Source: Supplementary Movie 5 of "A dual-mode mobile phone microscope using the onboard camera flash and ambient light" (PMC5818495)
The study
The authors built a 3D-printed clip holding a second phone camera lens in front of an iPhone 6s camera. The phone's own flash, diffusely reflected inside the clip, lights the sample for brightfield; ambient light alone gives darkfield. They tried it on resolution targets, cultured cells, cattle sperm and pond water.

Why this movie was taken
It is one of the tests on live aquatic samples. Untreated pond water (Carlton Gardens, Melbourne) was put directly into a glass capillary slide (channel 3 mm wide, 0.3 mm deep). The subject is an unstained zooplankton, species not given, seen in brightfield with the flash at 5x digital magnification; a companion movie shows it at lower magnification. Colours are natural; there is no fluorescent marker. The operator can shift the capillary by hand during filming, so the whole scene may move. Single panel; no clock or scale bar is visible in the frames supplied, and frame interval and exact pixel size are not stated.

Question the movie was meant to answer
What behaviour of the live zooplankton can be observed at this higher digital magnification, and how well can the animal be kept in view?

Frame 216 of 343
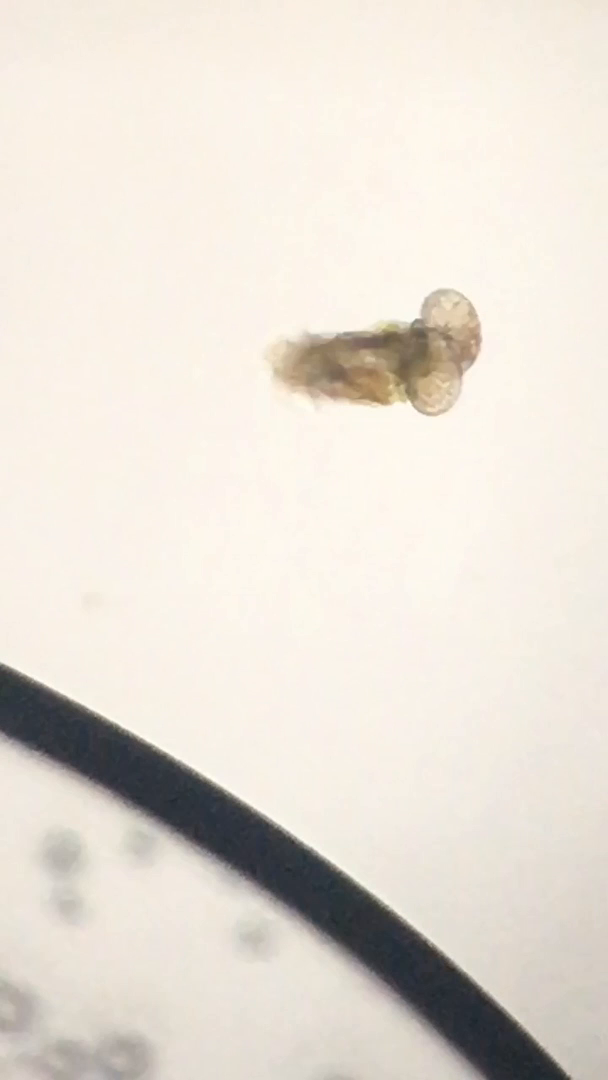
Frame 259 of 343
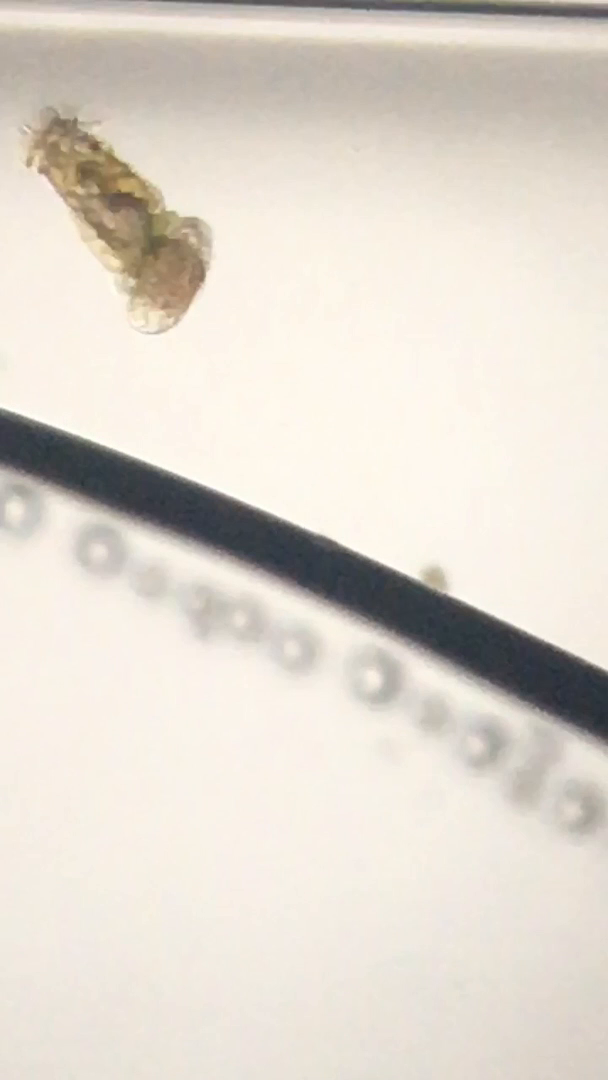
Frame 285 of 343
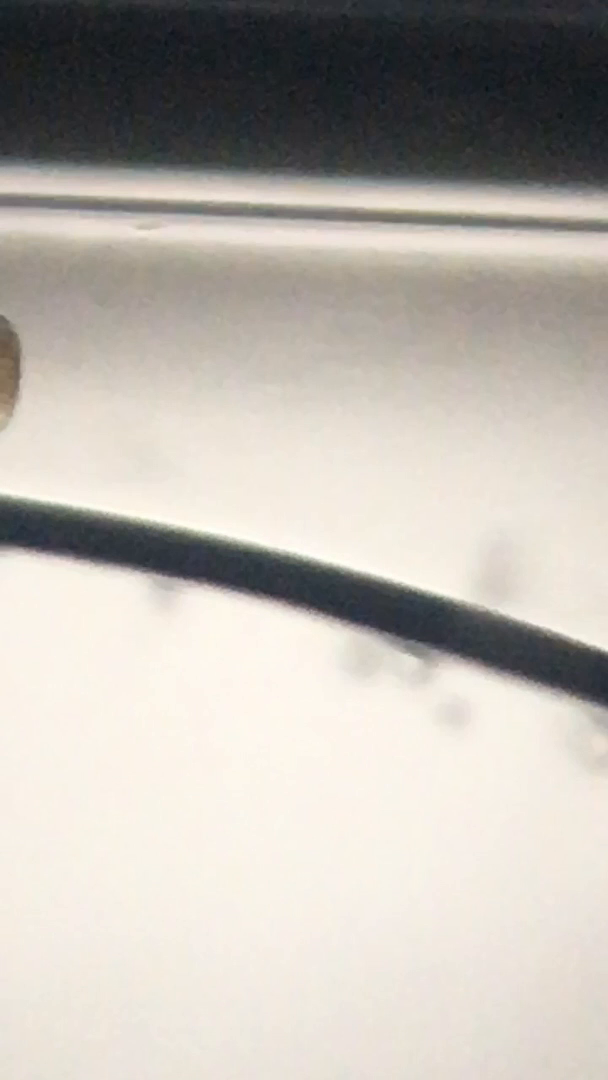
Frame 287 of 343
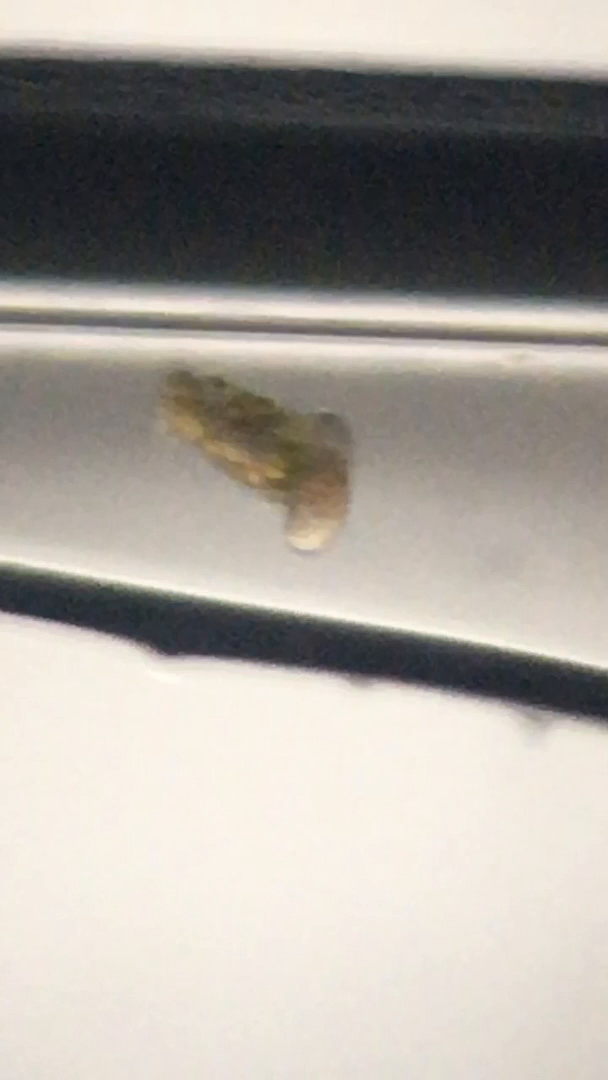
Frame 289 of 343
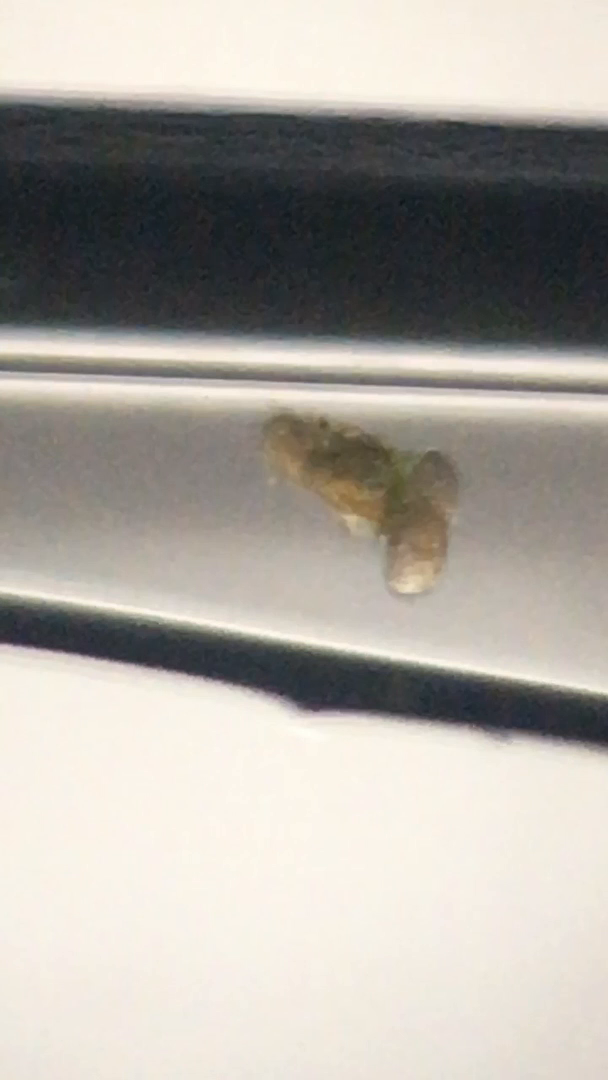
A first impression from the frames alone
Roll keeps a steady period of about 29 frames for four turns, then loses phase in the narrow passage. Frames: the broad trunk with both eggs parted recurs at 206, 235, 264, 294 and 323, which is every 29-30 frames. The view with eggs overlapped and a pale lobe toward the meniscus recurs at 196, 225 and 255. The rhythm therefore holds across open water, the turn along the wall and the first part of the passage, although the animal was already slightly slower there. After 323 it breaks. Frame 333 should resemble the narrow view at 303, but shows a broader trunk and a single egg band, and 343 shows a narrow trunk with parted eggs. The last half turn or so therefore lags, or less likely the roll sense reversed. The break comes as one egg reaches the bright fringe of the meniscus (323-327) and as travel slows. Inference: the roll is set by a fixed asymmetry of the ciliary drive, and is slowed only when the eggs nearly touch a boundary. If roll and advance slow by the same fraction, a lower ciliary beat rate is a rival cause.

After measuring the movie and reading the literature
Rolling rotifer makes one late turn when squeezed
A microscopic pond animal carrying two eggs spins about once every 30 frames as it swims, and one turn of about five, in a narrowing gap beside an air-water edge, comes about seven frames late; the spin does not reverse, and why it is late is unknown.

The animal looks like a loricate rotifer, probably Brachionus-like, with two eggs at its rear. It rolls about its long axis as it swims, turning the egg pair from side-by-side to overlapped and back. The first reader saw a steady 29-frame roll that lost phase in the narrow space between a channel wall and an air-water meniscus.

What is seen: the roll is real and ordered over about five turns of one animal. Matching frames across turns gives a period of 29-32 frames at first and 26-33 overall before the passage, in agreement with eggs scored by eye. "Steady" is therefore loose. If this phone filmed at about 30 frames per second, as the frame count of the 21-second Movie 1 suggests, a turn takes about a second.

One turn of about five is late, by about seven frames: lag 36-37 for start frames 296-304 in two colour analyses. Phase is not lost. The views return in the same order and sense, and frame 333 simply matches 298 instead of 303.

When it slowed is not settled. By eye the slow stretch is 324-335, when an egg overlies the meniscus fringe, 12-16 pixels from its dark edge. A continuous automatic path instead places most of the delay between about 299 and 321. The two methods disagree because scores are nearly flat there. Eggs do not fill the gap: they span about 60% of it at frame 324. Advance dropped from about 28 to 21 pixels per frame and recovered to about 26, but the comparison with roll depends on the eye timing.

The cause is untested. A mechanical brake near the boundary and an ordinary change of stroke or steering are about equally likely. Counting against a special role for the gap: lag shifted by six frames at 253-259 outside it. In Movie 4, the same animal rolled slowly beside the meniscus and stayed slow after clearing it, passed close to one side wall at about 350-352 without slowing, and later stopped rolling. So "slowed only near a boundary" fails, and fixed ciliary asymmetry cannot be tested without resolved cilia.

The source paper's passages, Figure 6 and supplement mention no roll or confinement effect. The nearest paper opened, on confined Paramecium, shows that confinement changes helical swimming. What is left as new is one late turn in one egg-carrying rotifer. Repeats with and without eggs, in channels of graded width, would decide.

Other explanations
1. Ordinary change in ciliary drive or steering, coinciding with the passage. About 40%, equal to the best explanation. For: Movie 4 half-turns vary from about 13.5 to 20 frames, slow values persist away from the meniscus, and rolling stops at about 438-484; Movie 5 lag varies 26-33 before the passage. Against: roll recovers by 335-343 and the late turn is the longest found in the steady swim.

2. Projection effect of yaw and tilt. About 15% as the main cause. For: body axis turns at 323-333 and matching is ambiguous there. Against: lag 36 persists to 343, when the body is level.

3. Frame timing. About 3%. Against: no repeated frames, and advance and roll both recover at unchanged brightness. Timestamps unread.

4. Reversal or missed turn. Under 2%; view order is unchanged.

5. Gradual wall drag through the passage. Not excluded: the gap narrows from about 324 to 232 px, and the earlier onset in a check would fit it. Included in the 40% for mechanical causes.

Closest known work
Nearest opened: PMC4541324 (passages). Paramecium swims helically in open fluid and meanders, turns or bends when confined. Same: confinement alters a helical ciliated swimmer. Differs: trajectories and turns, no roll-phase delay in the passages read, a single cell.

PMC7617974 (opened, only abstract text returned): Chlamydomonas rolls at a constant 1-2 Hz from a nonplanar beat. Same: steady roll near 1 Hz. Differs: single cell, mechanism imaged.

PMC8187229 (search abstract only, not opened): simulated multi-ciliated swimmers, metachronal wave and spinning. Differs: no boundary in the abstract.

PMC9586295, PMC10206458 (search abstracts only, not opened): wall effects on an alga's angular velocity; Paramecium meeting obstacles. Differ: no egg-bearing animal.

PMC12473341, PMC10121490 (search abstracts only, not opened): rotifer swimming under stressors; no roll in the abstracts.

Left as new: only a description of one late roll turn in one egg-carrying rotifer in a narrowing gap. Seven searches found no report of it; older rotifer work outside this collection was not reachable.

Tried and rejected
- My first version said the delay was localised at 324-335 and that the eggs nearly fill the gap. The continuous lag path and the gap measurement do not support either firmly, so both were withdrawn or narrowed and the probabilities lowered.
- Luminance matching in the passage was dominated by background bands; colour matching was clearer.
- Two larger scripts returned nothing and were rerun smaller.
- Lag matching in Movie 4 discriminated poorly; width periodicity and eye-scored crops were used.
- The notch lies on the meniscus and may not be fixed to the glass; failed tracks at 288-292 and failed tip masks were dropped.
- Movie 5 frames 124-169 show fast tumbling, no steady roll.

